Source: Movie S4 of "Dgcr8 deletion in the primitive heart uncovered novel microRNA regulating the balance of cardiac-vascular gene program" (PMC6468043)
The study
The authors delete Dgcr8, a gene needed to process microRNAs, in the Mesp1 cardiovascular progenitor lineage of mouse embryos (Mesp1-Cre; Dgcr8 loxP/loxP, "cKO") and study the forming heart and its cardiomyocytes (CM).

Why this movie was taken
It is part of the test of calcium handling in cultured cardiomyocytes. E9.5 hearts were dissected, dissociated into very small clusters and cultured on matrigel in a defined medium with bFGF. This movie shows the cKO cells; a companion movie shows controls. Cells are loaded with the calcium dye Fluo-4 AM (green, brighter when cytosolic calcium rises). Single panel, widefield fluorescence, 20x objective. The printed clock runs from 0 to about 65 s; the methods state 100 ms per frame, but the clock and frame count suggest about 0.23 s between distinct frames. The yellow scale bar has no stated length. The file was matched to the movie number by its order and the printed label "Fluo4 CM cKO E9.5".

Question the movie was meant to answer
Does Fluo-4 fluorescence in these cells change over time, and if so with what timing, regularity and shape?

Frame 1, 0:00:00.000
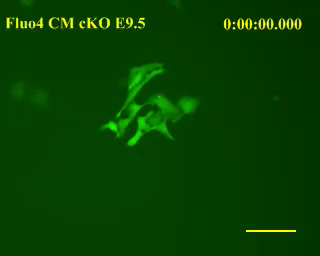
These are embryonic heart cells from an E9.5 mouse in which Dgcr8 was deleted in the Mesp1 lineage, so they should be short of mature microRNAs. At this stage, normal cardiomyocytes already beat spontaneously. Membrane depolarization opens voltage-gated calcium channels, the immature sarcoplasmic reticulum adds calcium through its release channels, and the rise drives the myofilaments. SERCA and the sodium-calcium exchanger then clear the calcium, and gap junctions can pass excitation between touching cells. Fluo-4 reports that cytosolic cycle, so the recording asks whether mutant cells still produce calcium transients, and whether these are regular, fully relaxing and shared between neighbours.

The cells have survived dissociation and attached to the matrigel: a small group has spread into elongated and branched shapes, with thin processes that appear to touch, while one neighbour stays rounder. They retain dye throughout their cell bodies, which implies working esterases and largely intact membranes. Some cells are brighter than others, but Fluo-4 is not ratiometric, so thickness and dye loading could explain this as well as calcium. One frame cannot show whether any cell is at rest or mid-transient, nor which are cardiomyocytes, since dissociated hearts probably also contribute endocardial or other cells.

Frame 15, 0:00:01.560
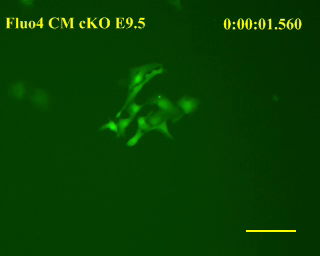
The linked cells are probably clearing calcium from their cytosol, so the recording seems to have opened with them already in a raised-calcium state. Fluo-4 falls gradually over about 1.5 s in most of the group, with no new rise. The loss is clearest in the thin processes and spread margins of the elongated cells, while rounded patches in the cell bodies stay brighter. These patches may be nuclei, where calcium often falls later than in cytosol in other cardiomyocytes, or simply thicker parts of the cell.

SERCA and sodium-calcium exchange would be the likely routes of removal. The shared timing fits electrical coupling, but the rise that would show how activity spread was missed. Bleaching at the start of illumination could also dim all the cells together; the faint distant cells change little, which weakly favours calcium. A renewed rise would settle this. The cells' outlines barely move, so contraction is not evident.

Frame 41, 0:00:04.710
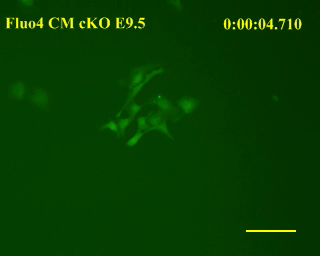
The coupled cells go on lowering cytosolic calcium for another 3 s without firing again, so this looks like one long recovery from a transient that began before recording. Fluo-4 falls smoothly in all the linked cells, with the steeper loss early and a shallower tail by about 4 s; the group as a whole takes nearly 2 s to lose half its signal. The brightest cell bodies now fade too, following the processes.

The bleaching explanation is weaker now: the faint isolated cells hold nearly steady while the group dims under the same light, and a small bright spot within the group keeps its excess over the cytosol around it. That spot is probably dye trapped in a compartment that does not follow cytosolic calcium.

The wild-type cells of the companion movie lose half of each rise in about 0.5 s and most of it within about a second, so this decline is slow by comparison. Weak SERCA or exchanger activity, continuing calcium entry or leak, dye buffering or cool medium could each prolong it. One mutant group against one wild-type group cannot yet tie it to microRNA loss. No contraction is evident, and a resting level is not yet certain.

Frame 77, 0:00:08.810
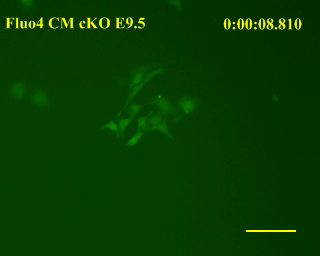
The coupled cells have settled close to a low-calcium, quiescent state, and no new transient starts in these 4 s. Fluo-4 loses only a little more signal in the cell bodies and processes, and it does so steadily, so most of the clearance was over by about 5 s. This last drift is small enough that slow bleaching could account for part of it, since the isolated cells also look marginally fainter.

The group has now gone nearly 9 s without firing. Embryonic mouse hearts at this age usually beat once a second or faster, although dissociated cells often slow down or pause. A transient that decayed as slowly as the first could hardly have gone unnoticed here. The pacemaking drive is therefore probably weak, with too little inward current (funny current, calcium channels or exchanger) to bring the membrane to threshold, or the cells are still refractory after the long calcium load. The cells keep their shape, consistent with rest.

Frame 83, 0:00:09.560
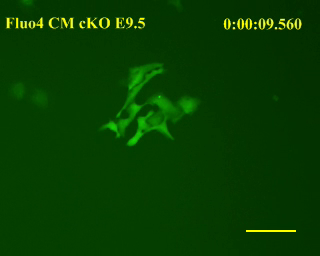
The linked cells fire a new calcium transient after about 9 s of decline and quiet, so they can still reach threshold, apparently on their own. Fluo-4 begins rising at about 8.9 s and is still climbing at a nearly constant rate at 9.56 s. The elongated cells, their processes and the rounder neighbour all begin to brighten within the same 0.1 s. The lower branched cell, however, reaches half its rise about 0.1 s before the upper elongated cell. It may start the firing, or simply fill faster. Spread this quick favours electrical coupling through gap junctions over a slow diffusing signal. The isolated cells stay flat, so illumination is not the cause, and this renewed rise settles that most of the earlier decline was calcium removal, not bleaching.

Cytosol leads: thin margins and processes gain most, while a rounded central area, probably a nucleus, now turns dimmer than its surroundings. This supports the earlier idea of nuclear lag.

A rise lasting over 0.5 s is slow for cardiomyocytes. Prolonged channel entry or poorly synchronized reticulum release could explain it, though dye buffering may contribute. Contraction remains unclear.

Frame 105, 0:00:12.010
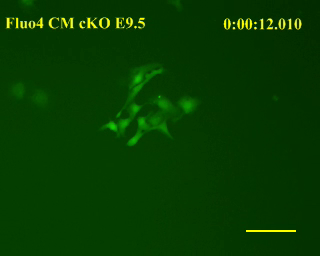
The coupled cells have passed the peak of the transient and are clearing calcium again, slowly and together. Fluo-4 tops out at about 9.8-9.9 s, then falls in every linked cell, including the rounder neighbour, with no second upstroke. After 2 s the cell bodies still hold appreciable signal, so slow removal is a repeatable property of these cells, not a quirk of the opening.

The order of loss is informative. Thin processes and spread margins fade first, losing half their rise in about 1 s, while rounded central patches brighten relative to them by about 10.1 s, peak later and take about 2 s to halve. A thickness effect alone would not reverse the contrast of the branched cell's centre with its rim, so these are probably nuclei, filling and emptying through nuclear pores behind the cytosol.

The opening of the recording had the same height and the same pattern of dim centre and bright margins, so it began almost exactly at an earlier peak, putting successive firings roughly 10 s apart. SERCA and exchanger activity may be weak, but continued entry or dye buffering remains possible. The outlines show no clear contraction.

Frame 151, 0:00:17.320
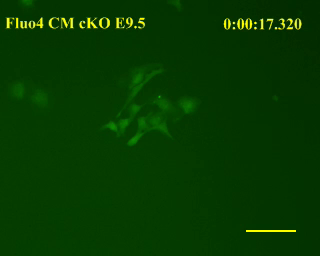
The linked cells complete a second slow recovery and return to quiet, without firing again more than 7 s after the peak. Fluo-4 falls together in all of them, most clearly until about 14.7 s, then flattens into a shallow tail. The decline has no shoulder or second bump, so no secondary release large enough to see interrupts it. The isolated cells stay nearly steady, again pointing to calcium removal rather than bleaching.

The probable nuclei lose much of their contrast with the surrounding cytosol, as expected if nuclear calcium is catching up as it drains through the pores.

Two recoveries with a similar course suggest a stable, slow clearance process. The pause continues after most calcium has gone, so the elevated calcium itself probably does not set the whole interval. Slow diastolic depolarization, or slow refilling of the reticulum, could set the rest. If the roughly 10 s rhythm holds, the next firing should come near 19 s. The outlines still show no clear contraction.

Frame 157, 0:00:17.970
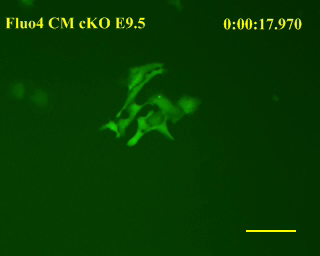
The linked cells fire a second full transient, showing that they have a slow, repeating spontaneous rhythm rather than an isolated discharge. Fluo-4 begins to rise by about 17.4 s and is still climbing at 17.97 s. The previous upstroke began near 8.9 s, so this onset-to-onset interval is about 8.5 s, somewhat shorter than the roughly 10 s I estimated. One measured interval cannot establish regularity.

The whole group, including the rounder neighbour, again starts to rise within about 0.1 s, supporting fast electrical coupling, while the isolated cells stay flat. The lower branched cell is again about 0.1 s ahead of the upper elongated cell at half rise, so the same cell may start both firings. Processes and margins fill strongly, and an oval central area in the branched cell becomes dimmer than its surroundings, repeating the probable nuclear lag.

The climb again lasts over 0.5 s, so the slow upstroke is reproducible. Prolonged channel entry or staggered reticulum release could cause it, though dye buffering remains possible. A shortening of the cells is still not evident.

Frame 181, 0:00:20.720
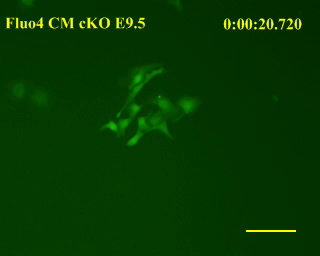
The linked cells turn from calcium release to removal, and the second transient follows nearly the same course as the first. Fluo-4 is highest at about 18.4 s, roughly 1 s after onset, then falls in every linked cell, including the rounder neighbour. By 20.7 s the cell bodies still hold clear signal, so neither the slow climb nor the slow clearance is a one-off. The matching shape suggests a stereotyped cycle of entry, release and removal rather than random leak, though it cannot separate weak SERCA or exchanger activity from dye buffering.

The probable nuclei again trail the cytosol: rounded patches in the upper elongated cell and its neighbours stand out from about 18.4–18.9 s and stay bright while margins and processes drain.

Since the recording opened with calcium already raised, the first onset-to-onset interval must have exceeded 9 s, against about 8.4 s now, so the rhythm is slow and perhaps mildly variable. The outlines still show no clear contraction.

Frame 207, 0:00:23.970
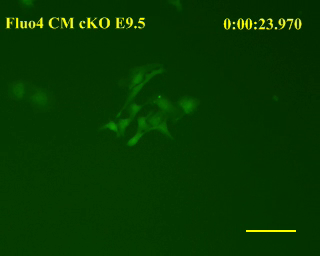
The linked cells finish clearing the second transient and approach quiet again, with no new firing about 6.5 s after its onset. Fluo-4 falls together in every cell of the group, including the rounder neighbour. Most of the loss comes before about 22.6 s, leaving a shallow tail, while the isolated cells and the trapped-dye spot stay nearly steady. The probable nucleus in the upper elongated cell loses much of its contrast with the cytosol, consistent with delayed drainage.

This third slow recovery, counting the one at the opening, shows that removal, though slow, still brings calcium near its earlier low level before the next firing, so no marked build-up is apparent. The cells may spend this tail reloading the reticulum while a weak pacemaker current, perhaps helped by inward exchanger current, moves the membrane toward threshold. If the 8.4 s interval repeats, the next rise should begin near 26 s. No contraction is evident.

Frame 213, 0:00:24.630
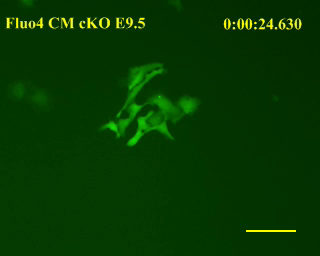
The linked cells fire their third transient earlier than I predicted, so the rhythm is spontaneous and repeating but not fixed. Fluo-4 starts rising at about 24.0-24.1 s and is still climbing at 24.63 s, which puts this onset about 6.7 s after the last. The intervals now run more than 9, about 8.5 and about 6.7 s. The pacemaking drive may be strengthening, perhaps through inward exchanger current from residual calcium, faster reticulum refilling, or light and dye stress. Random variation remains possible with so few beats.

The shorter pause does not prevent a strong response: every linked cell starts to brighten within about 0.1 s, including the rounder neighbour, with the lower branched cell again slightly ahead of the upper elongated one, while the isolated cells stay flat. Processes and margins fill rapidly, and the oval centre of the branched cell again lags as a probable nucleus. Release therefore seems largely recovered within 6.7 s, although the peak may not have been reached. The outlines still show no clear contraction.

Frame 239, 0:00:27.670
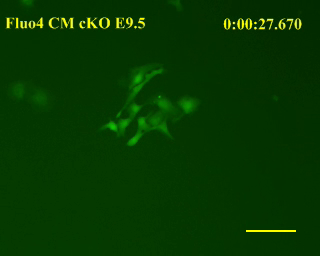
The linked cells top out and switch to net calcium removal, so the earlier firing produced a complete transient with the same slow shape as before. Fluo-4 is highest near 24.9 s, again a little under 1 s after onset, then falls smoothly in every linked cell, including the rounder neighbour, with no second release. The rise is as large as before, although it starts from a slightly higher level because the last clearance was cut short. At 27.67 s, some 2.8 s past the peak, cell bodies still hold clear signal while the margins and fine processes have largely drained.

The shorter 6.7 s pause therefore changed when the cells fired more than how they handle calcium. This suggests that the pacemaking step varies while release and clearance stay stereotyped, and that the reticulum, if it is the main source, had mostly refilled.

The probable nuclei lag again: the one in the upper elongated cell stands out from about 25.1-25.7 s, and the oval centre of the branched cell loses its dark contrast as the surrounding cytosol empties. The outlines still show no clear contraction.

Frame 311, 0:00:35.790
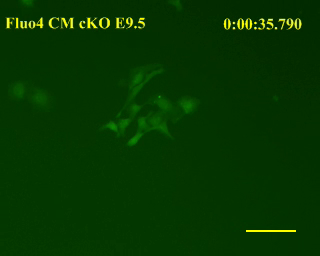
The linked cells finish clearing the third transient and then stay quiet, so their pacemaking is irregular rather than steadily quickening. Fluo-4 falls together throughout the group, mostly before about 31 s, then flattens into a shallow tail without a second rise. No firing has followed the onset near 24.1 s for about 11.6 s, longer than either measured interval (8.4 and 6.7 s). A transient this slow would not have slipped by unseen. My earlier suggestion that the drive might be strengthening now looks wrong.

Calcium reaches its low level several seconds before the pause ends, so slow clearance alone cannot set the interval. A weak pacemaker current drifting near threshold would probably make firing erratic in this way. Slow reticulum refilling could also contribute, though release looked strong after only 6.7 s.

The probable nuclei lose most of their contrast as they drain, and the isolated cells stay nearly steady. The coupled cells keep their shape, consistent with rest.

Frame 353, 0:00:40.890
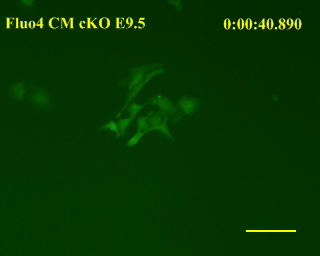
The linked cells hold at low calcium for five more seconds and then begin a fourth transient, ending the longest pause so far. Fluo-4 stays flat until about 40.8 s and has risen modestly by 40.89 s, so nearly 17 s separate this onset from the last, at least twice the earlier intervals. I see no slow calcium ramp beforehand, so any pacemaker drift probably happened in membrane voltage or inside the reticulum, where this dye would not show it.

This first step of the rise reaches every linked cell but is uneven: the lower branched cell has already made about a fifth to a quarter of its rise, the upper elongated cell only about a tenth, and its rounded centre less still. The rounder neighbour brightens slightly, while the isolated cells do not. The whole group therefore still seems to be recruited together after a long rest, probably led by or near the branched cell, which suggests that coupling persists and that initiation is the unreliable step. Beats may have failed during the pause, but none produced a visible calcium rise. Peak size cannot be judged yet, and contraction is not evident.

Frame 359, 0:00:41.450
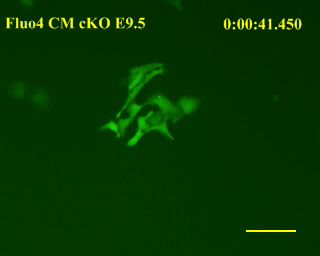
The linked cells drive the fourth transient up strongly, so the long pause has not cost them the ability to mount a large response. Fluo-4 climbs steadily from 40.89 to 41.45 s in every member of the group, including the rounder neighbour, while the isolated cells stay flat. The lower branched cell stays about 0.1 s ahead of the upper elongated cell, as in earlier firings. This confirms that the modest earlier rise was the start of a shared firing, and that coupling survived the rest.

The upstroke is still gradual after nearly 17 s of recovery, when calcium channels and the reticulum should have had ample time to reset. Incomplete recovery is therefore an unlikely cause of the slow rise. Prolonged entry across the membrane, poorly coordinated release from an immature reticulum, or dye buffering fit better.

Cytosol again leads: the oval centre of the branched cell falls behind its brightening rim, as expected for a nucleus filling late. The peak may not have been reached, and the outlines show no clear shortening.

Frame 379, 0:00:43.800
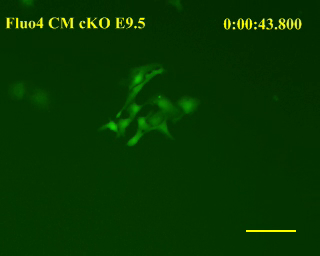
The linked cells pass the peak of the fourth transient and switch to net calcium removal, with the same slow time course as after shorter pauses. Fluo-4 is highest between about 41.5 and 41.9 s, again roughly 1 s after onset, then falls smoothly in every linked cell, including the rounder neighbour, with no second release. About 2 s past the peak, the cell bodies still hold clear signal.

Pauses of 6.7, 8.4 and 16–17 s have thus all led to similar-looking transients. Rest length seems to matter little to release or clearance over this range, so the irregularity probably lies in triggering. Slow clearance after the longest rest also argues against calcium build-up from closely spaced beats as its cause; weak SERCA or exchanger activity, prolonged entry and dye buffering all remain possible.

The probable nucleus of the upper elongated cell stands out from about 42.2 s as the surrounding cytosol drains first, repeating the nuclear lag. The outlines show no clear contraction.

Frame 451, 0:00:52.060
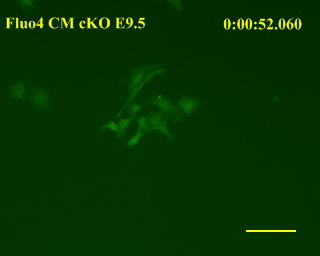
The linked cells finish clearing the fourth transient and return to rest, and they have not fired again about 11 s after its onset. Fluo-4 falls in every member of the group, including the rounder neighbour, mostly by about 47–48 s. It then stays nearly level, with no second bump, while the isolated cells and trapped-dye spot change little. The probable nucleus of the upper elongated cell loses most of its contrast, as delayed drainage predicts.

The current pause already exceeds the 8.4 and 6.7 s intervals, so firing remains infrequent and irregular. Calcium has been near its low level for about 4 s without triggering a beat, which again places the limiting step in initiation rather than removal. A weak inward pacemaker current, or a resting voltage that leaves calcium channels inactivated, could keep the group below threshold, but this dye reports neither. The cells keep their shape, consistent with rest.

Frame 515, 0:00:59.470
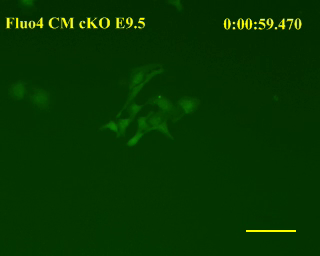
The linked cells stay at rest for the whole 7 s, so their pacemaking has now been silent for longer than at any earlier point. Fluo-4 drifts only marginally lower in the cell bodies and processes, including the rounder neighbour, and no clear upstroke appears by 59.47 s. With the last onset between 40.1 and 40.9 s, the current pause is already about 19 s, against 16–17 s for the previous longest.

The measured intervals thus run about 8.4, 6.7, 16–17 and now at least 19 s. The rhythm is irregular and may be slowing, perhaps because the pacemaker current is weak or because light and dye are taking a toll, but four complete transients are too few to separate a trend from chance.

The low signal held through this rest shows no gradual calcium overload that could explain the silence. The cells keep their shape and dye, so membrane failure is unlikely.

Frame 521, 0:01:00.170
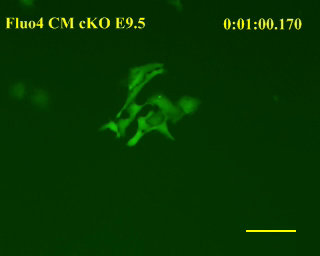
The linked cells fire a fifth transient, ending the longest rest of the recording and showing that their pacemaking had paused, not stopped. Fluo-4 starts to rise at about 59.5-59.6 s and climbs through 60.17 s, so this onset comes roughly 19 s after the last. The intervals of about 8.5, 6.7, 17 and 19 s are irregular, with the longer pauses coming later. That could mean a weakening pacemaker drive, but four intervals cannot rule out chance.

A strong rise after a minute of illumination makes general damage by light or dye less likely, though a selective effect on pacemaking remains possible. Every linked cell, including the rounder neighbour, starts to brighten within about 0.1 s while the isolated cells stay flat, so coupling also persists. The lower branched cell leads the upper elongated one by about 0.1 s at half rise, as in all four earlier upstrokes, so it is a plausible starting point, although faster filling would look the same.

The climb again lasts over 0.5 s. Processes and margins fill strongly, and the oval centre of the branched cell turns darker than its rim, repeating the probable nuclear lag. The outlines show no clear shortening.

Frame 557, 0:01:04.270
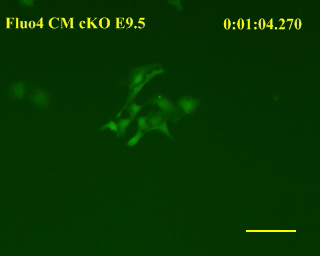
The linked cells top out and clear the fifth transient with nearly the same slow shape as before, so even a 19 s rest changes when they fire more than how they handle calcium. Fluo-4 is highest at about 60.4-60.6 s, roughly 1 s after onset, then falls smoothly in every linked cell, including the rounder neighbour, without a second release. By 64.3 s the spread margins have largely drained while cell bodies keep some signal, and the isolated cells stay nearly steady.

Cytosol again turns over before the probable nuclei: the one in the upper elongated cell stands out from 60.9 s, and the oval centre of the branched cell loses its dark contrast as its rim empties. The margins of the upper elongated cell halve in about 1 s, as in every earlier transient, but several cell bodies now empty somewhat more slowly than before. One such decay is too little to call a trend.

Release and removal therefore look intact enough to repeat, but slow, while initiation is erratic. Weak SERCA or exchanger activity, prolonged entry and dye buffering remain possible. Contraction is still not evident, perhaps because myofilaments are poorly organized or the cells are firmly attached.

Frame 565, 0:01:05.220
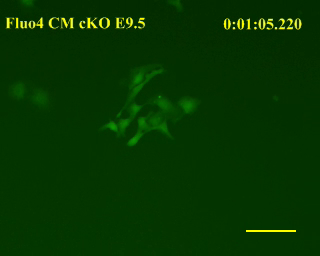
The linked cells are still removing the last of the fifth transient's calcium, and no new firing begins. Fluo-4 dims only modestly over this second, in the cell bodies and in the rounder neighbour alike. Some 5.7 s after onset the group still holds about a sixth of its rise, compared with about a tenth at the same point in earlier transients, so this clearance is slightly slower and the shallow tail is not quite reached. The isolated cells stay essentially steady. The recording ends near here, before full rest can be confirmed.

Over 65 s these mutant cells answer the movie's question consistently. Fluo-4 does oscillate, through five shared firings at irregular intervals of about 6.7 to 19 s, each with a rise of roughly 1 s and a decay of several seconds. Excitation is probably shared through gap junctions, and the release and removal machinery cycles repeatably but slowly. Starting a beat is the least reliable step, which probably reflects a weak pacemaker current. The wild-type cells of the companion movie fire about every 2.6 s, regularly, rise in under 0.4 s and halve in about 0.5 s, so both the slow kinetics and the erratic timing set the mutant group apart. That fits an effect of microRNA loss, but it is one small mutant group against one larger, denser wild-type cluster, and group size, dissociation, temperature and dye buffering could contribute.

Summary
These Dgcr8-mutant heart cells act as a small coupled group that fires spontaneously, shares each calcium rise, clears it slowly and rests. The movie opens at the peak of a firing that began before recording. New transients start near 8.9, 17.4, 24.0, 40.8 and 59.5 s. Each climbs for about 1 s, loses half its rise in nearly 2 s and drains over roughly 5–6 s, with no second release. Processes and margins fill first and halve in about 1 s; rounded centres, probably nuclei, follow and take about twice as long.

Depolarization probably spreads through gap junctions and opens calcium channels, with reticulum release adding calcium. SERCA and sodium-calcium exchange would then remove it. The isolated cells stay nearly steady, so illumination does not cause the cycles, although some early bleaching is possible. Distinct frames come about every 0.12 s. All linked cells start within one such step, but the lower branched cell reaches half rise about 0.1 s before the upper elongated one in all five upstrokes. It may be the starting point, or may only fill faster. Response shape is largely repeatable and timing is not. No contraction is evident.

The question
Yes, Fluo-4 changes over time, and the movie shows this clearly: compare the high signal at 24.63 s with the partly drained cells at 12.01 and 43.80 s and the tail at 52.06 s. Onset intervals of about 8.5, 6.7, 17 and 19 s are irregular. Each transient is smooth and asymmetric, with a gradual, nearly straight rise and longer decay. Rise size hardly varies. In the last transient several cell bodies empty somewhat more slowly.

The wild-type movie looks different: 25 transients about 2.6 s apart and nearly regular, rising in about 0.4 s and halving in about 0.5 s. Mutant cells labelled as given miR-1 still fire slowly (four transients in 33 s), whereas those labelled miR-541 oscillate about every 0.9 s. This fits a microRNA effect on timing and kinetics, but each is a single group, and the wild-type cluster is larger and denser. The clock and the stated 100 ms per frame differ by only about 15%, which would not change these conclusions. Five onsets cannot establish a slowing trend.

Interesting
1. Probable nuclei follow the cytosol in every transient, contrasting dark in the branched cell during upstrokes (24.63 s) and bright in the upper cell during recovery (12.01, 43.80 s). Wild-type cells also show dark rounded centres at the upstroke, so the lag itself is probably normal. In adult rat heart cells the nuclear rise is likewise delayed and decays more slowly, mainly through diffusion across nuclear pores [PMC6373492]. Slow transients could expose calcium-dependent transcription to longer signals; in embryonic mouse heart cells, reticulum calcium release controls whether HDAC5 enters the nucleus [PMC5789715]. I am fairly confident of the lag, less so of nuclear identity. A nuclear stain and a nucleus-targeted calcium sensor would test it.

2. Rest length varies nearly threefold while rise size and the decay in the upper cell's margins barely change, suggesting that initiation is unreliable but release and cytosolic removal are stable. My confidence is moderate, given five firings. Pacing the cells and recording voltage, with funny-current or exchanger blockers, would separate triggering from calcium handling.

3. Strong shared transients produce no evident shortening. Sarcomeres may be poorly organized, adhesion may resist shortening, or these may not all be cardiomyocytes. My confidence is low, because shortening is not obvious in the wild-type movie either and this view may miss small movements. Brightfield motion tracking, followed by troponin and alpha-actinin staining of the same cells and controls, would test this.

